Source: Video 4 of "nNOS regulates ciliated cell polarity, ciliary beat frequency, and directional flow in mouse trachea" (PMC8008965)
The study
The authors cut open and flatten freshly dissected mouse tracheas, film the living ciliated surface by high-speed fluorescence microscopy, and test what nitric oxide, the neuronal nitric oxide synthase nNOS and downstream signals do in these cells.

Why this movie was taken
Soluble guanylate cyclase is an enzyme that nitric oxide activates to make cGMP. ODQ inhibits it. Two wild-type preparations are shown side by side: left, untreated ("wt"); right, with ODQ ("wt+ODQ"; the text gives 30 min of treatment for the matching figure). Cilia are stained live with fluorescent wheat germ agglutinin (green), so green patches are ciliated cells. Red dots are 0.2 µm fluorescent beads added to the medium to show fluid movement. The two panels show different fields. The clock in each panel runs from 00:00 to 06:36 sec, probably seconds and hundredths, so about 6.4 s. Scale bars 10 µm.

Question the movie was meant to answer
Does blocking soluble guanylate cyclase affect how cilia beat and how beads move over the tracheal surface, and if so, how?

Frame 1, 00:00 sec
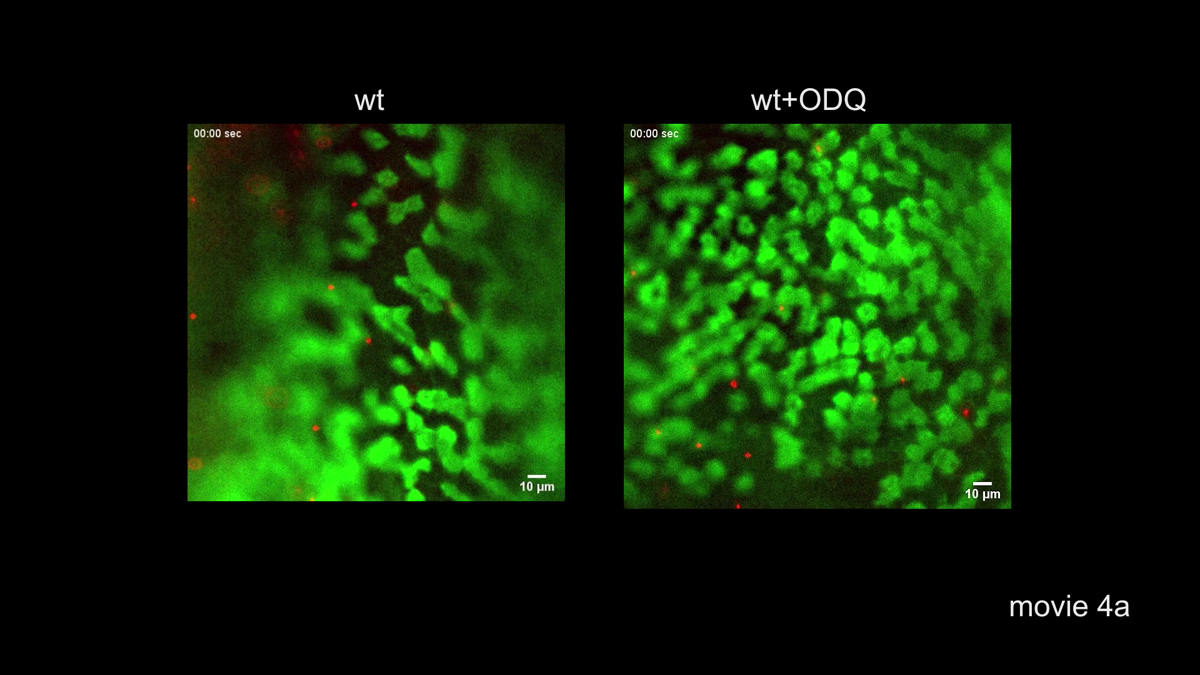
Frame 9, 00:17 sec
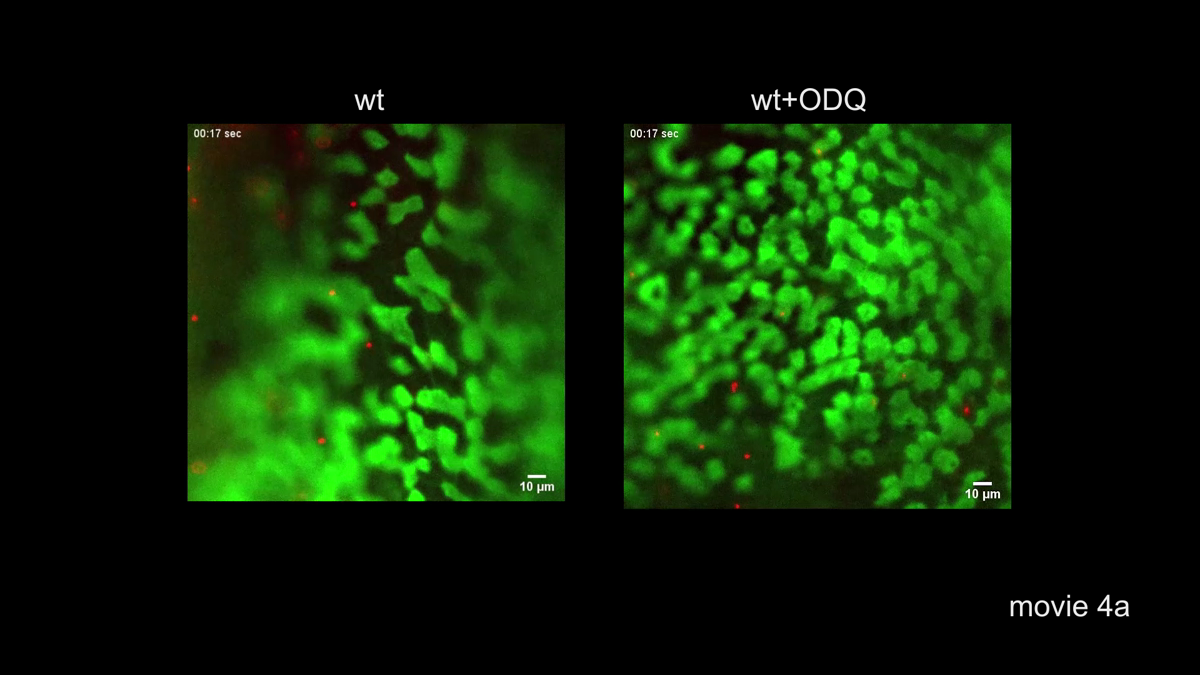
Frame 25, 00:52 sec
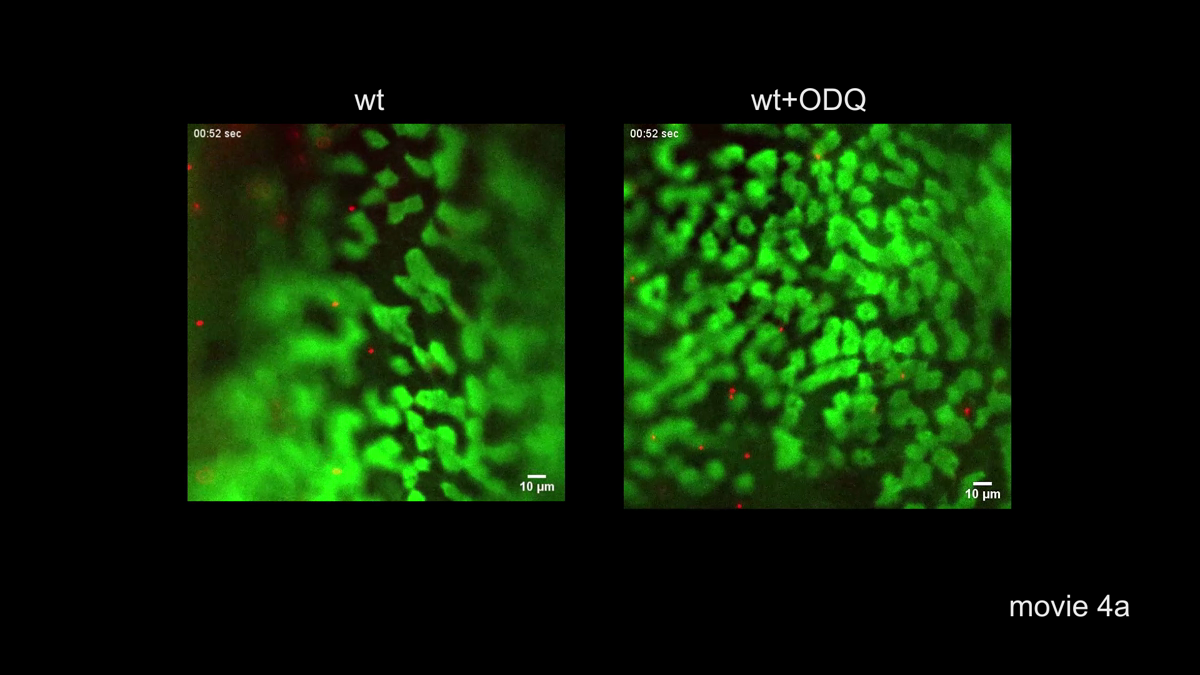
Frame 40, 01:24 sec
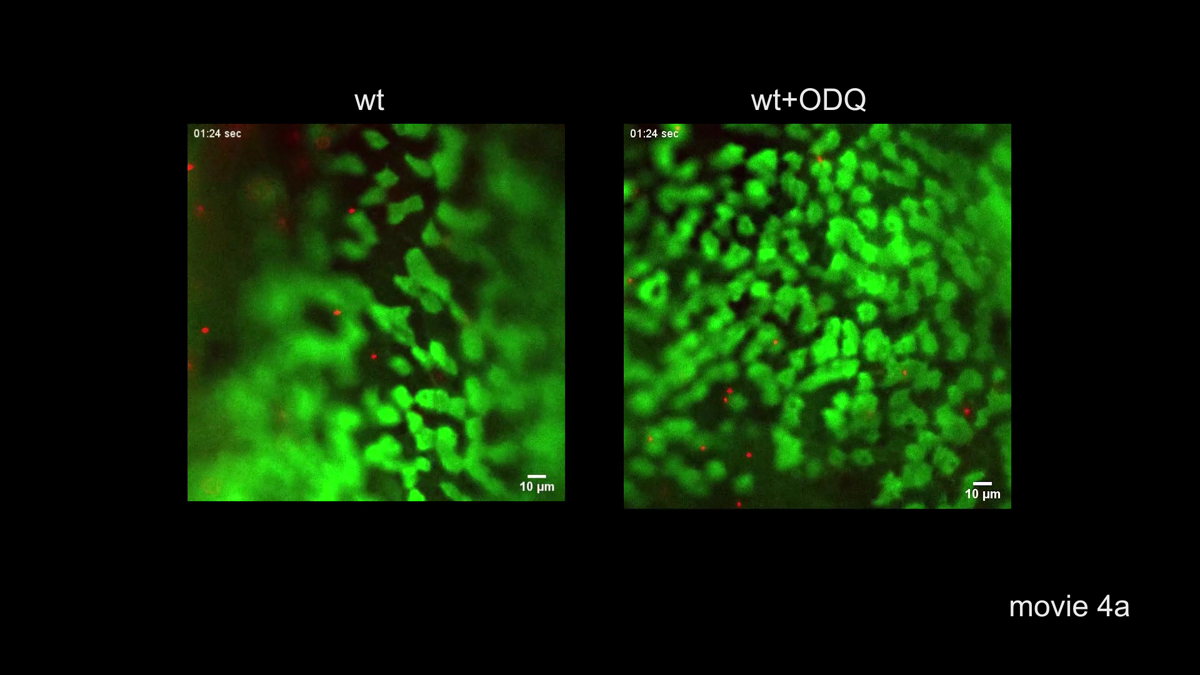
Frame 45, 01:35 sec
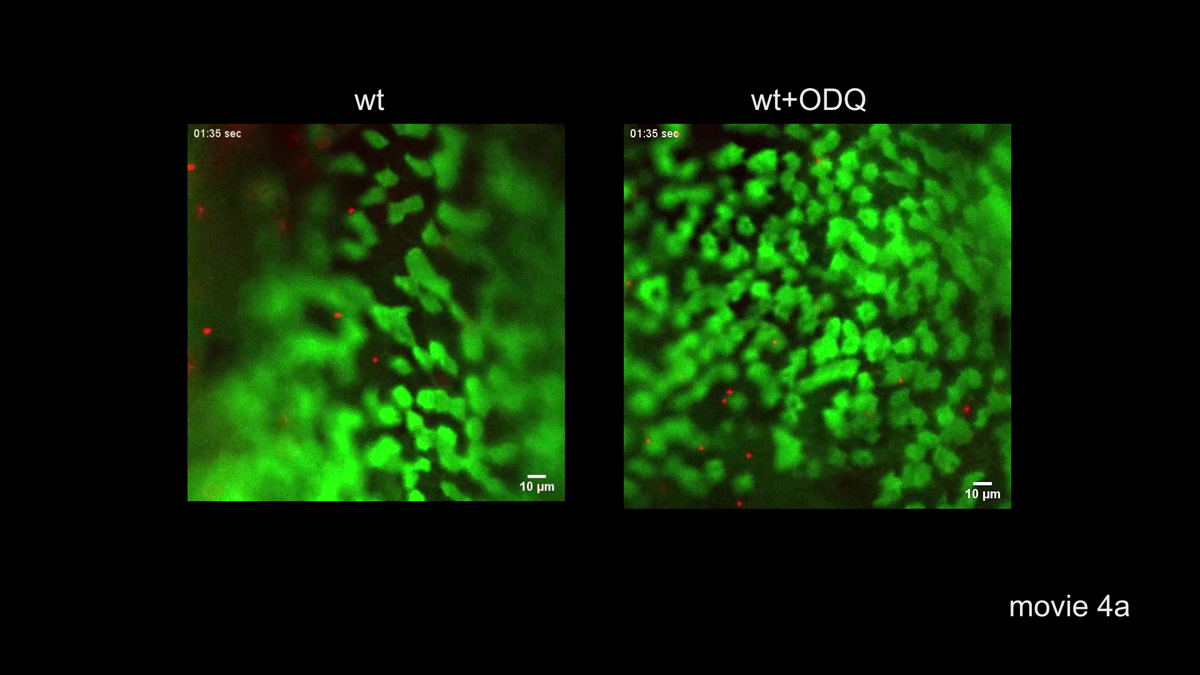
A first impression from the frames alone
The moving part of the treated beat is itself slow; a longer rest alone would not explain the slowing. Seen: the riding bead takes roughly 10-13 counts to swing upstream and about 10-15 to return, then rests downstream until the next cycle at about 36 counts. Its moving phase alone therefore outlasts three whole untreated beats of 6-7 counts, and the two swings take similar times. Established: airway cilia rest after the effective stroke, and the effective stroke is normally the faster one. Inference: blocking cGMP synthesis may slow dynein-driven bending in both directions and also delay the start of the recovery stroke. A bead loosely held by mucus could smooth a faster stroke.

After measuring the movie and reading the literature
Treated airway cilia move slowly, not just rest
In one mouse airway spot treated with a drug that blocks cGMP production, a bead riding on the cilia took longer to swing back (10 of 10 beats) than the fastest untreated cells take for a whole beat, so longer rests alone cannot explain that bead's slow cycle; whether the drug causes this is untested, and slow beats also occur without it.

Whether ODQ slows cilia in general, and through cGMP, cannot be tested here: there is one informative bead, no before/after and no rescue of ODQ.

Airway cilia beat with a fast effective stroke, a slower recovery stroke and, when slow, a rest (established; also). The question is whether treated cilia are slow only because they rest longer.

A bead on a dim ciliated patch in the treated panel cycles every 17.0 ± 1.2 frames, or 37 clock counts. It rests downstream for 7.5 frames, swings upstream in 4.4, turns for 2.2 and returns in 2.7. Free beads drift the way the fast swing points, so the fast swing is taken as the effective stroke. The first reader was right about the period, the rest and the slow upstream swing, but wrong that the swings are similar: the return is faster in 10 of 10 cycles.

The untreated panel's main rhythm is about 3 frames. In 10 of 10 cycles the bead's recovery swing is longer than that whole beat, so rest alone cannot turn that beat into this one. Aliasing would only shorten the untreated beat. The return swing is not longer than one such beat, so slowing in both directions is not shown.

Is the bead faithful? Stained cilia 12-14 pixels away change with it; 4 of the 8 best pixels lag by 0-1 frame. But averaged green changes at 4 pixels do not copy its timing: 2 of 4 change upstream in 3.0 frames, quicker than the bead, and 3 of 4 return more slowly. Intensity is not position, so this neither confirms nor refutes a slow recovery. A second treated bead has a similar period but nearly symmetric swings.

The step to the drug is weaker. Slow cells occur without it in nNOS knock-out tissue and in untreated wild-type tissue, where 12-37% of periodic pixels read above 8 frames. A field-wide test of swing against period failed its planted control and is discarded. If counts are sixtieths of a second, the phases are about 98 ms effective, 159 ms recovery and 272 ms rest.

The source paper reports beat rate, flow and coordination. Slow bending in slow tracheal beats is known: low pH lengthened the effective stroke and the interval of isolated mouse cilia, with recovery unchanged. What is left as new is a long recovery swing under ODQ, in one bead. Side views of single cilia at 200 fps or more, before and after ODQ with 8-Br-cGMP, would decide.

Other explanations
1. Bead loosely held in mucus, or carried by several cilia out of step, smoothing or stretching a faster stroke (about 20%). For: upstream green change of 3.0 frames in 2 of 4 pixels, quicker than the bead; the mucus tether was not tested. Against: the bead's downstream swing (2.7 frames) is sharper than the green return (4.5-8 frames), and 4 of the 8 best pixels show lag 0-1 frame.
2. Rest-only lengthening (about 10%): needs an untreated beat with a recovery near 4.4 frames. The fast left-panel cells cannot hold one; slower untreated cells, as in V5, could.
3. Slow-cell heterogeneity or preparation state, not ODQ (about 50% as the cause): 37% of periodic pixels in V4 wt, 12% in V1 wt and 30% in V5 wt read above 8 frames; KO cells are slow without ODQ.
4. Sampling alias of a fast ODQ beat (<3%): smooth 17-frame path; methods give 10 ms exposure.
5. Clock scale: affects milliseconds only; comparisons inside the movie use frames. If counts are 1/60 s, the wt peak is about 9-10 Hz, near the paper's 9.8 Hz (inference; acquisition was 65 fps).

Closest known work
Nearest: PMC11312401 (opened): isolated mouse tracheal cilia, 250 fps; lowering pH from 8.0 to 7.0 slows the beat from about 15 to 3 Hz, effective stroke 36-37 to 136 ms, intervals 31 to 234 ms, recovery unchanged at 37-40 ms. Same: a slow tracheal beat has slow bending as well as longer rest. Differs: cAMP/pH, not cGMP; here recovery is the longer swing. Left as new: only a long recovery swing under ODQ, in one bead.
PMC6197291 (opened): bead on the tip of a single mouse tracheal cilium; fast effective, slow recovery stroke. Same order of speeds; no ODQ.
PMC8008965 (source, opened): ODQ slows CBF; no phases found.
PMC4588039 (opened): review of cGMP and cilia motility; passages found had nothing on ODQ or airway stroke phases.
PMC3555703 (opened): ependymal stroke paths; no drug slowing.
PMC7817014 (opened): CFAP53 and DNAH9 loss lower tracheal CBF and beating angle; no phase timings in passages read.

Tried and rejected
Green-channel swing times by period in 6 panels looked as if swings scaled with period, (fast+slow)/period about 0.62-0.66 in nearly every bin. A planted test showed bias: fixed-swing and proportional waves give nearly equal values at short periods, and 0.46-0.47 vs 0.55-0.56 at 17-19 frames; not used as evidence. No other riding bead had a comparable waveform. Cycle-to-cycle variation did not show which phase sets the period (10 cycles, all P>0.18). My earlier statement that green swings are no quicker than the bead's was wrong for the upstream swing and is withdrawn: 2 of 4 pixels are quicker.

